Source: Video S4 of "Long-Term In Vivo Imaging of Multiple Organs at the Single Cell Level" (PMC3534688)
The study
The authors transplant pieces of organs under the skin of the mouse ear pinna, where the skin is thin, and test whether the grafts survive and function and whether they can be imaged in live animals with a two-photon microscope.

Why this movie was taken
It is part of testing whether the model can be used to study cell-to-cell interaction. Thymus tissue from a newborn EGFP mouse was placed in the ear of a BALB/c nude mouse, which lacks a thymus. Eight weeks later the mouse was irradiated and given T-cell-depleted bone marrow from DsRed mice; imaging was 4 weeks after that, in the anaesthetised animal. Green = EGFP, from the thymus donor; red = DsRed, from the marrow donor. The paper does not name the types of the individual cells. Single panel, a 3D rendering with a grid, starting 93 µm below the surface. 20 frames; the printed clock runs from 0 to about 28.4 min, so roughly 1.5 min per frame if evenly spaced. Scale bar 30 µm.

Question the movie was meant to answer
What can be made out of the green and red cells in the ear-thymus graft of a live mouse, and what do they do over time, including relative to each other?

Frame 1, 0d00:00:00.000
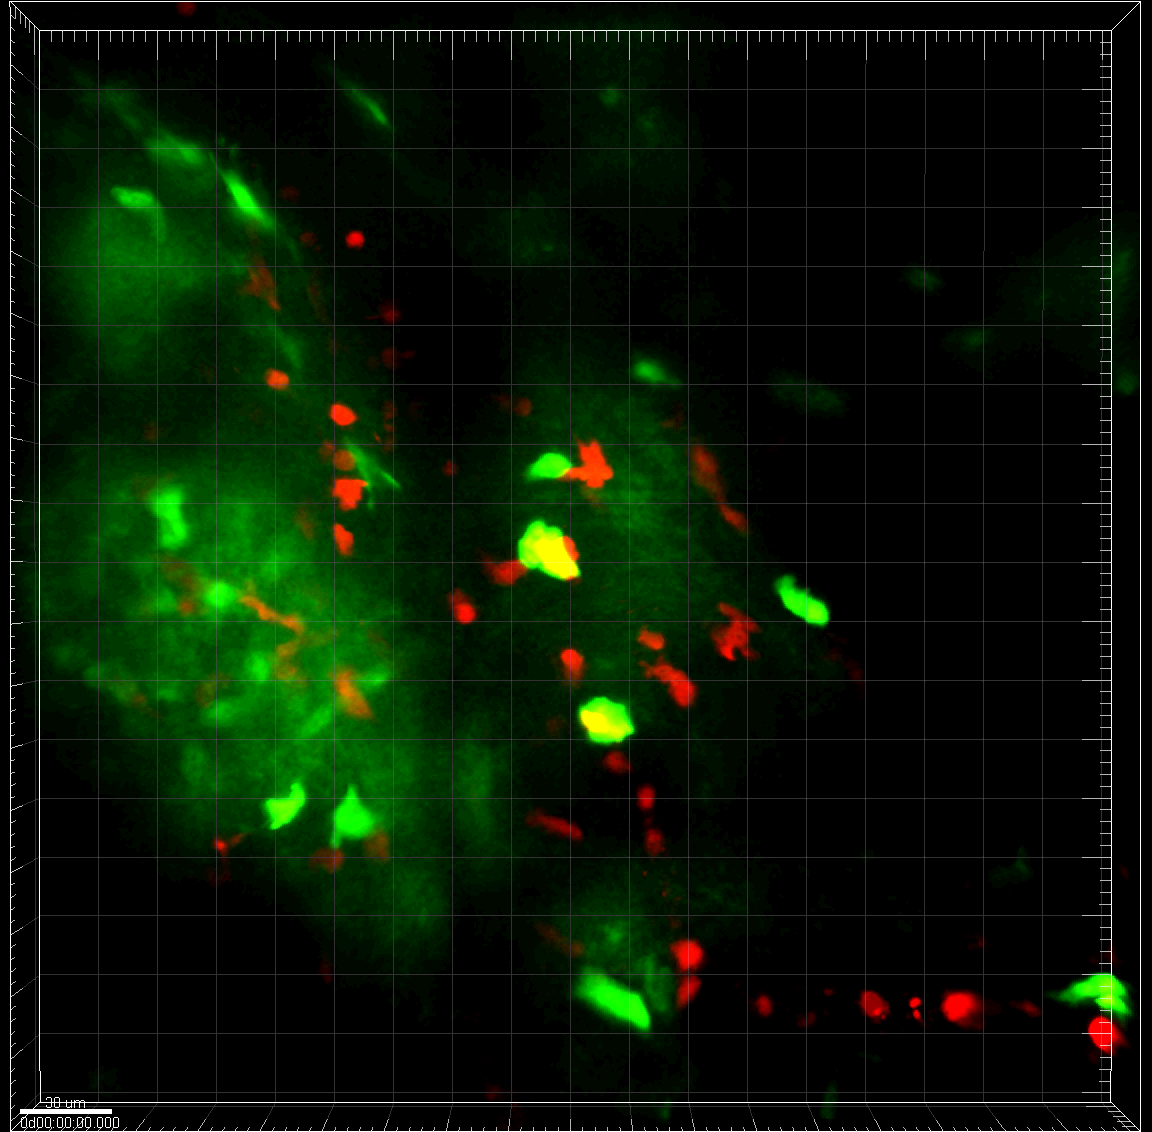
The thymus is a scaffold of stromal cells that marrow-derived progenitors enter, where they mature into T cells through repeated contact with epithelial and dendritic cells. Here EGFP marks cells from the newborn thymus donor and DsRed marks descendants of the marrow given four weeks earlier, so the movie asks whether newcomers populate the graft, move through it and touch its resident cells.

Marrow-derived cells are already in the graft, among surviving donor cells. The EGFP cells are probably stroma and long-lived resident macrophages rather than thymocytes: six weeks after embryonic thymus grafting in other work, over 99% of thymocytes came from the host, yet about 70% of one macrophage population was still the donor's (PMC9754631). They include large, angular bodies about 15–25 µm long, thin spindles that could be fibroblasts or vessel-associated cells, and a diffuse mass that is probably dense graft tissue out of focus.

The DsRed cells are mixed: compact, rounded ones about 5–10 µm across, in the range of lymphocytes, and larger branched or elongated ones that resemble dendritic cells or macrophages. Several line up in rows, perhaps along vessels or tissue borders.

One branched DsRed cell abuts an EGFP cell, and two bulky central cells carry both signals. That could mean close contact, uptake of material, autofluorescence or cells overlapping in depth; a single frame cannot decide, nor show who is moving.

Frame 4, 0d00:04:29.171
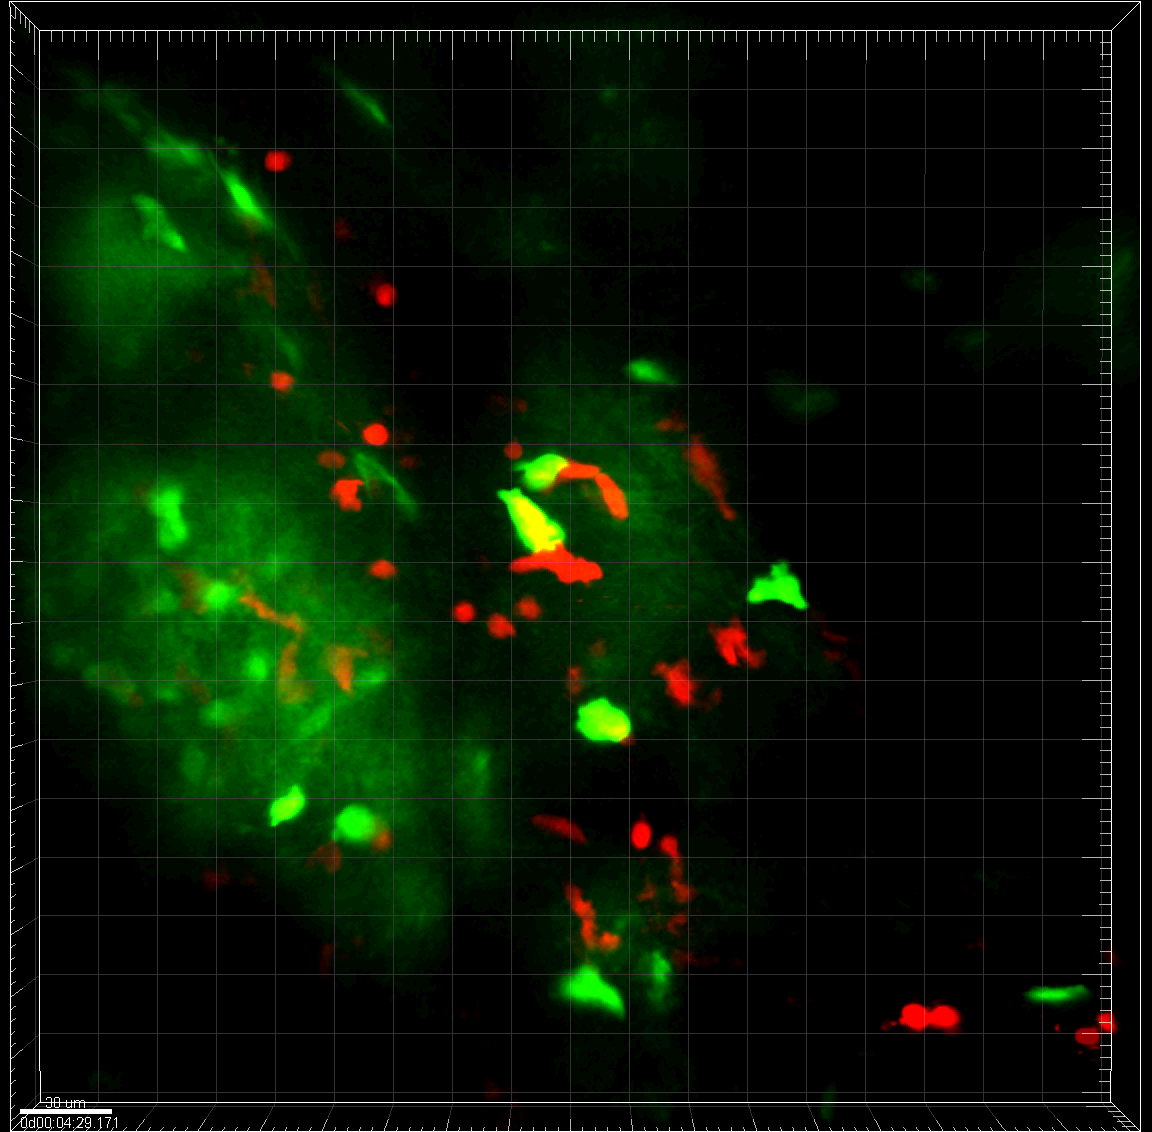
The graft turns out to hold crawling and shape-changing cells from both donors. The outer spindles and diffuse EGFP tissue stay fixed, so this is not drift, although one thin forked EGFP cell at the edge of the dense tissue lengthens and loses a branch. Several angular EGFP cells change outline within minutes: one at the graft border broadens into a triangle and shifts about 9 µm, and others round up or narrow. Such mobile cells could be donor-derived macrophages or dendritic cells rather than fixed stroma.

Rounded DsRed cells are the faster population. Two below the centre advance in file at roughly 5 µm/min at first, just under the 6–8 µm/min reported for early thymocytes (PMC4528182). Elsewhere their rows refill so quickly that individuals cannot be matched, so crawling and vessel transport both remain possible.

The branched DsRed profile draws out into a curved arm that still abuts its EGFP neighbour, but a narrow seam now divides it, so two cells may lie end to end. One double-signal cell elongates with a DsRed cell extended along its end; the other stays put while its DsRed signal shrinks toward one edge, hinting at overlap by a separate cell.

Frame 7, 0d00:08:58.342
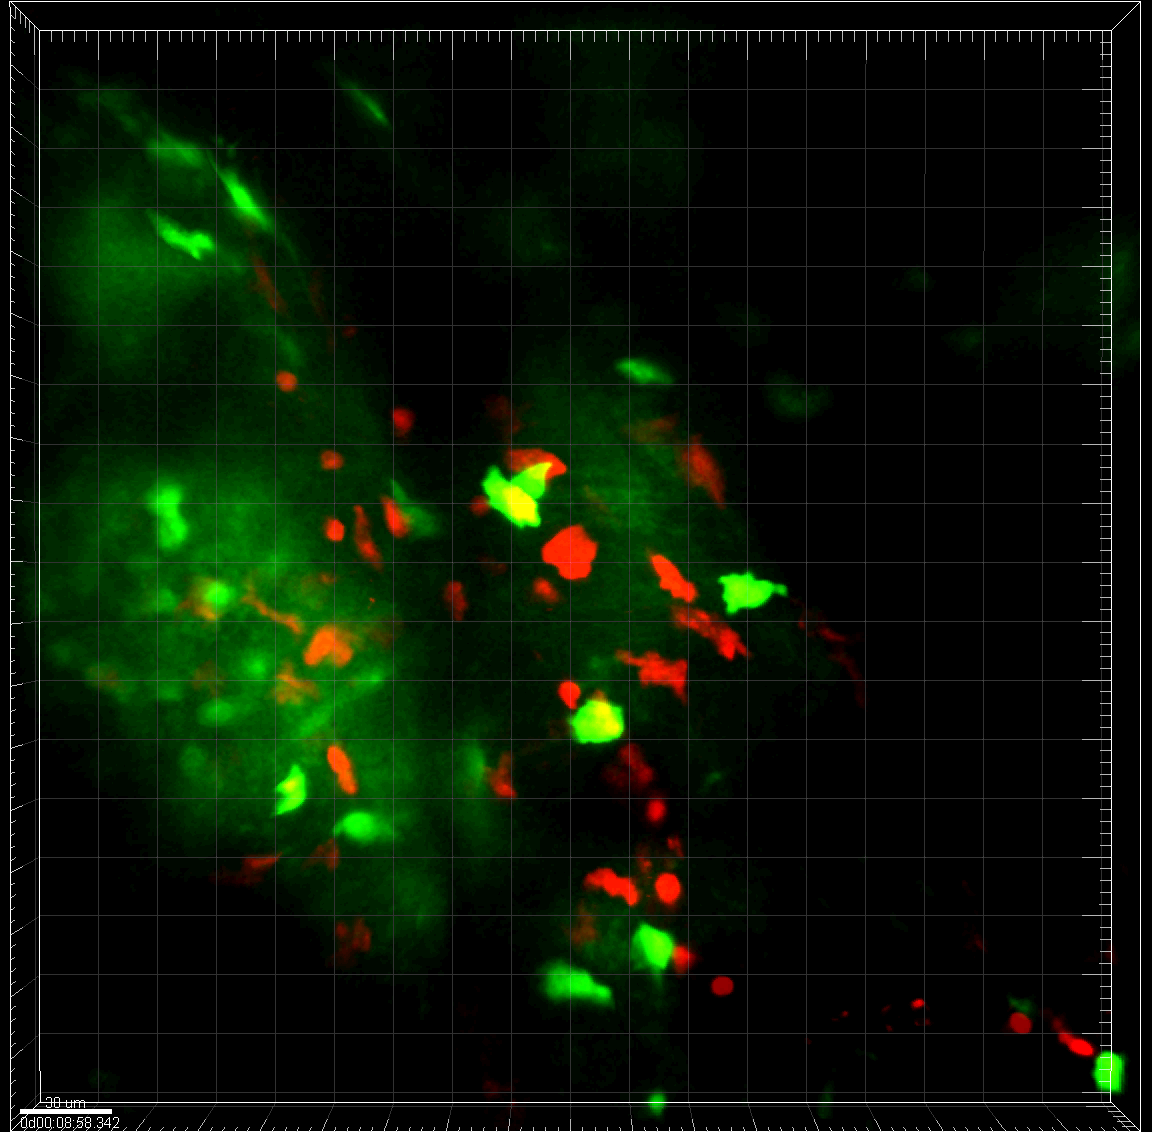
Rounded DsRed cells make brief, changing contacts while crawling through the graft. One leaves the trio at the centre, travels about 30 µm at roughly 7 µm/min, within the 6–8 µm/min reported for early thymocytes (PMC4528182), and ends against the lower double-signal cell. Whether it paused to interact or was only passing is not yet clear.

The curved DsRed arm parts into two cells: one crawls about 30 µm away at a similar speed, toward the border EGFP cell, while DsRed signal remains beside the original EGFP partner. The large DsRed cell next to the other double-signal cell draws in its extensions, rounds up and separates, as that double-signal cell shifts against its EGFP neighbour. Its DsRed signal persists after the separation, making uptake or autofluorescence more plausible than overlap with that cell.

EGFP cells also crawl: the border cell moves about 10 µm inward, trailing a thin tail. Round DsRed cells along the outer rows come and go between frames, favouring vessel transport there.

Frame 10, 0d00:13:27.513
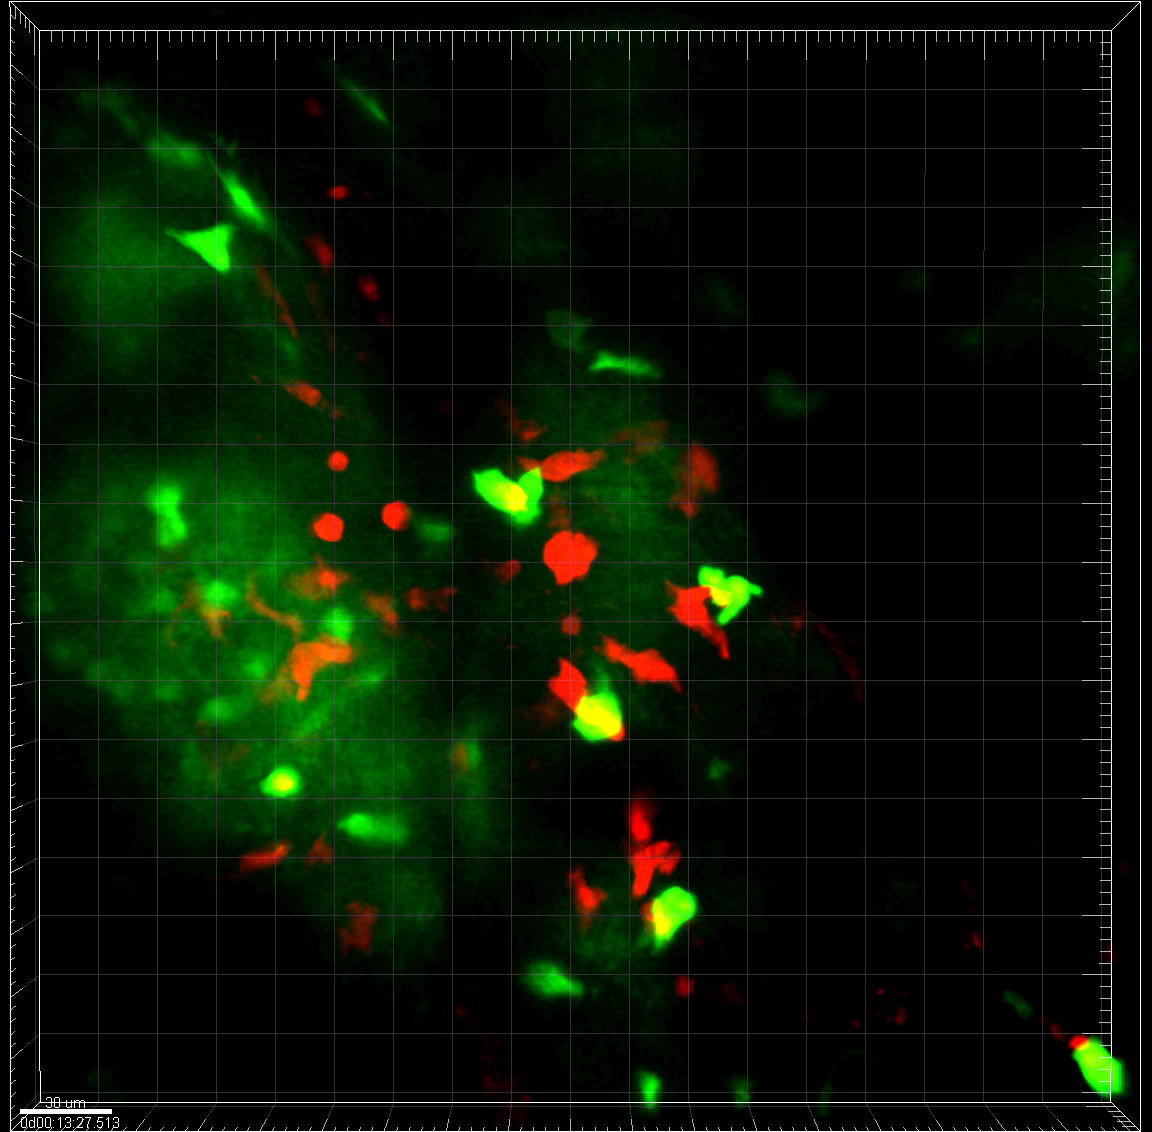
Marrow-derived cells now hold longer contacts with donor cells, and some donor cells move to meet them. The small DsRed cell that reached the lower double-signal cell did not just pass: DsRed signal stays at that site for the whole interval and ends as a broad lobe against it. DsRed also emerges from the opposite edge, so a cell squeezing over or around the EGFP cell is plausible.

At the border EGFP cell, the DsRed cell that had crawled away from the curved arm arrives, joins a second, branched DsRed cell and presses against it, so one marrow-derived cell has apparently visited two donor cells in succession. The border cell forks around them and gains double signal chiefly at the interface. Farther down, an EGFP cell crawls about 12 µm toward a regrouping DsRed cluster and gains double signal on the facing side. Autofluorescence cannot easily explain such rapid, localized gains; close apposition or depth overlap fits better, though uptake is not excluded. This resembles antigen-presenting cells probing neighbours, but identities remain a guess.

The large rounded DsRed cell barely moves, so motility differs among marrow descendants. Outer rows still turn over quickly.

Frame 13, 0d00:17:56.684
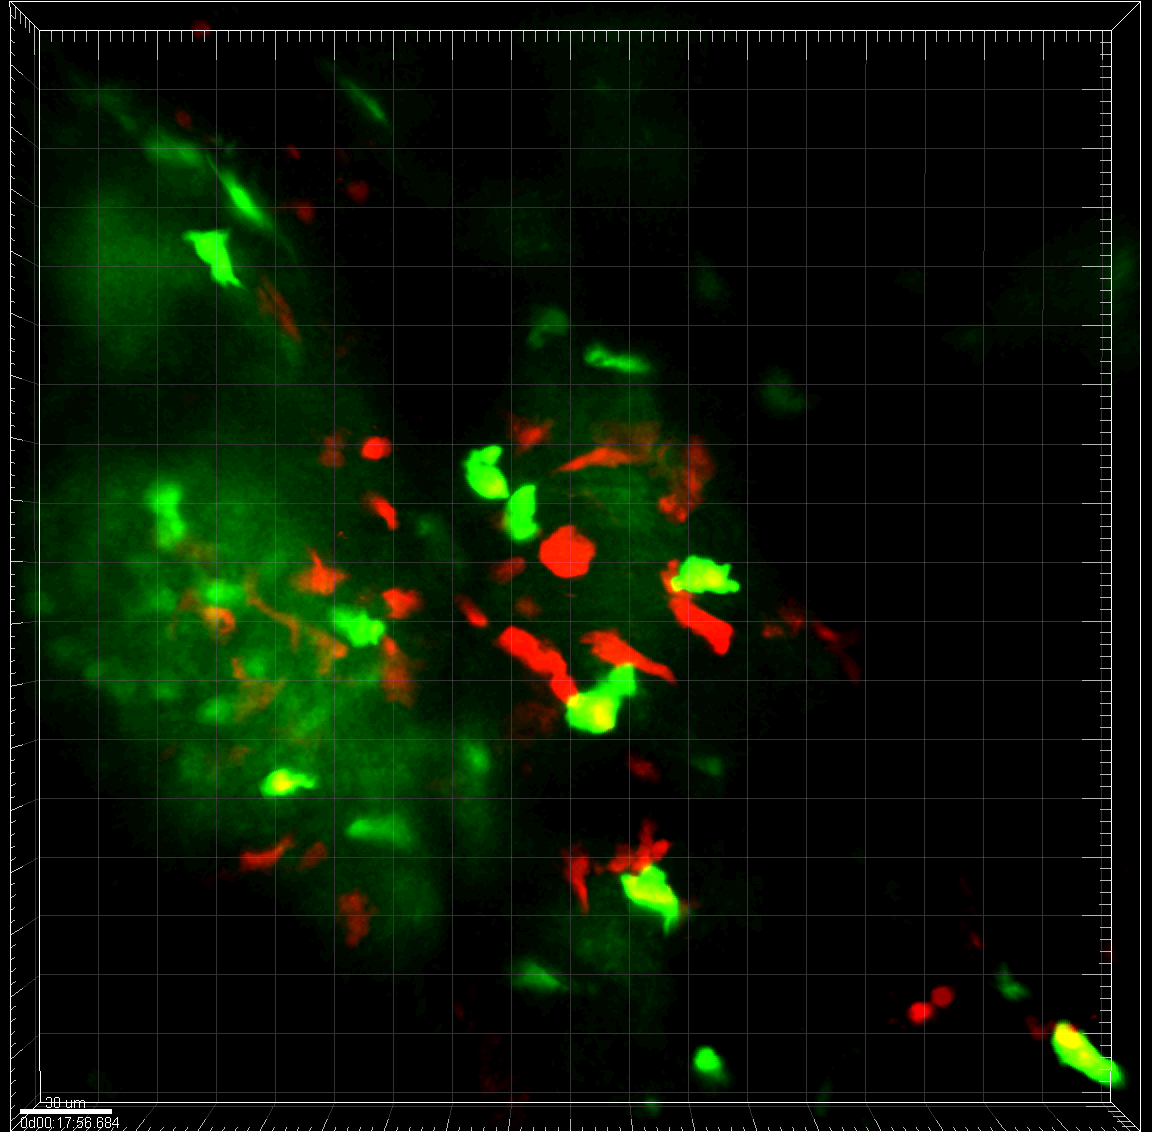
Donor and marrow-derived cells are remodelling their contacts, exchanging positions along each other's surfaces rather than staying locked together. Beside the lower double-signal cell, a file of at least two DsRed cells now leads up to it, the nearest touching its edge. A blunt EGFP lobe also reaches another DsRed cell. The combined EGFP outline has grown by nearly half, from about 210 to 300 µm², so the lobe is more likely a second donor cell coming into view than an arm.

The border EGFP cell had a DsRed neighbour wrapped beneath it; that cell slides off into a rod and most of the double signal goes with it, before a patch returns at another edge. A weaker DsRed trace remains through its body, so not all of it left with that neighbour.

The upper double-signal cell and its EGFP neighbour pull apart as two bodies. The DsRed-positive share of the pair drops from about a third to under a tenth, yet no DsRed cell is clearly seen carrying it off; a cell moving above or below, rotation or loss of internal material could each explain it.

Farther down, the EGFP cell crawls about 9 µm along the DsRed cluster, keeping contact. The large rounded DsRed cell stays put. The repeated re-contacting resembles immune-cell scanning, but what signals pass is unknown.

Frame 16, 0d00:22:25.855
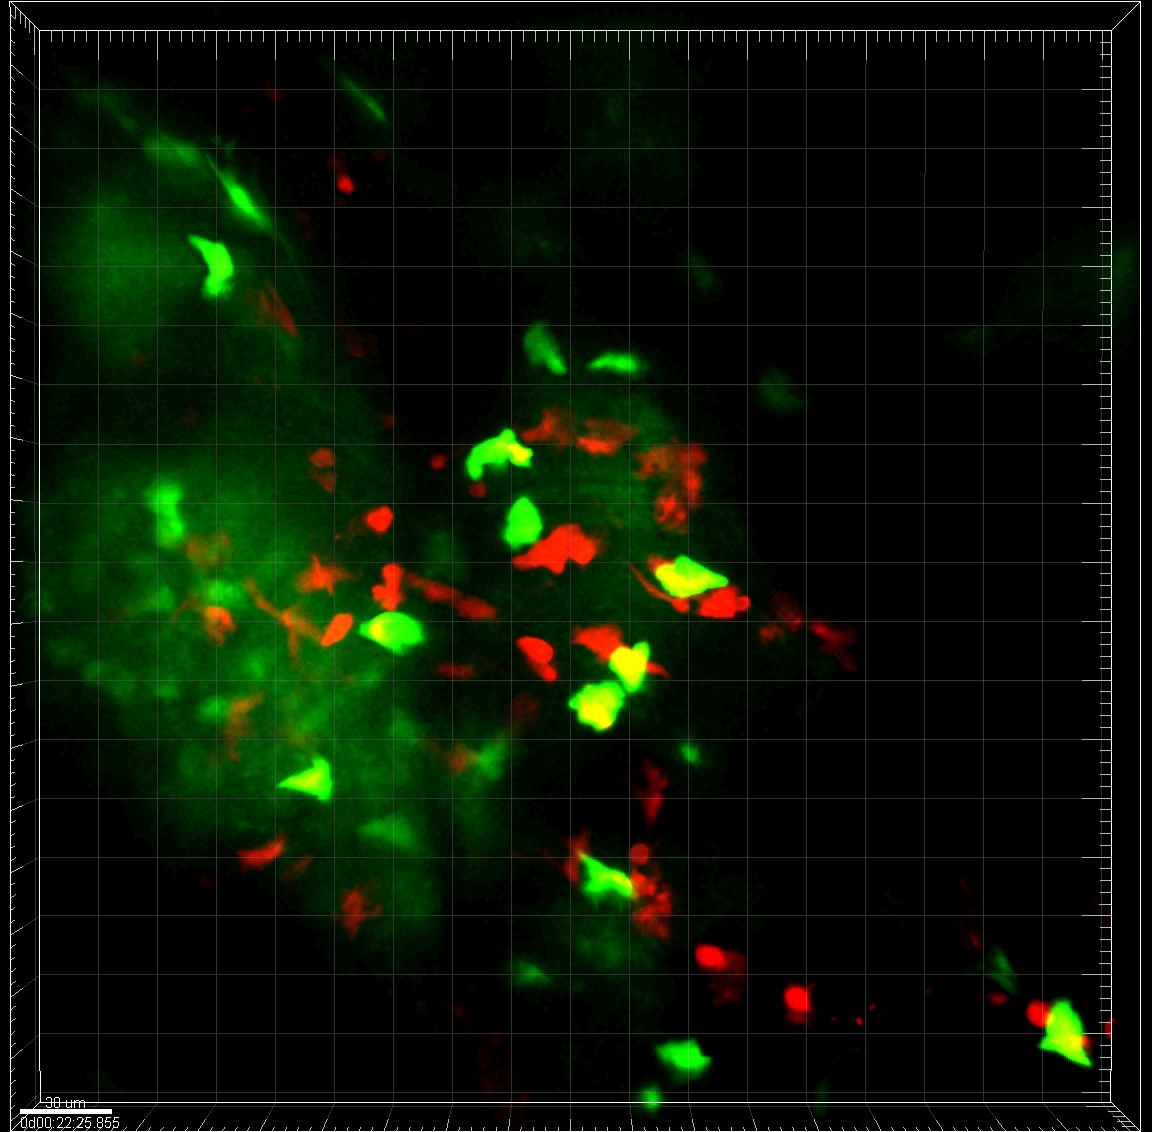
Donor and marrow-derived cells keep making and breaking contacts, now on a scale of minutes. Small DsRed cells touch a rounding EGFP cell at the edge of the dense graft tissue, and one slides past and separates within about 3 minutes. The large DsRed cell, parked until now, reaches the EGFP cell beside it. Its profile widens from about 18 to 27 µm, but the side arm lies where a dimmer DsRed cell sat, so joining by that neighbour may account for much of the spread. Above, the former upper double-signal cell, which had nearly lost its DsRed signal, extends an arm toward the DsRed arch and regains it chiefly at the tip, consistent with contact.

At the lower double-signal cell, the EGFP lobe pulls away as a second body, confirming two donor cells as far as the outlines show; division is less likely. Its double signal coincides with an overlapping DsRed cell. DsRed protrudes at one edge of the lower cell, then the opposite one, fitting a small cell crawling across, though internal signal remains possible.

The border cell keeps gaining: DsRed now covers about three-quarters of it. By contrast, the EGFP cell at the lower cluster crawls on another 15 µm in the same direction, loses much of its double signal and touches a different DsRed cell with its leading tip. Whether these contacts transmit signals is unknown.

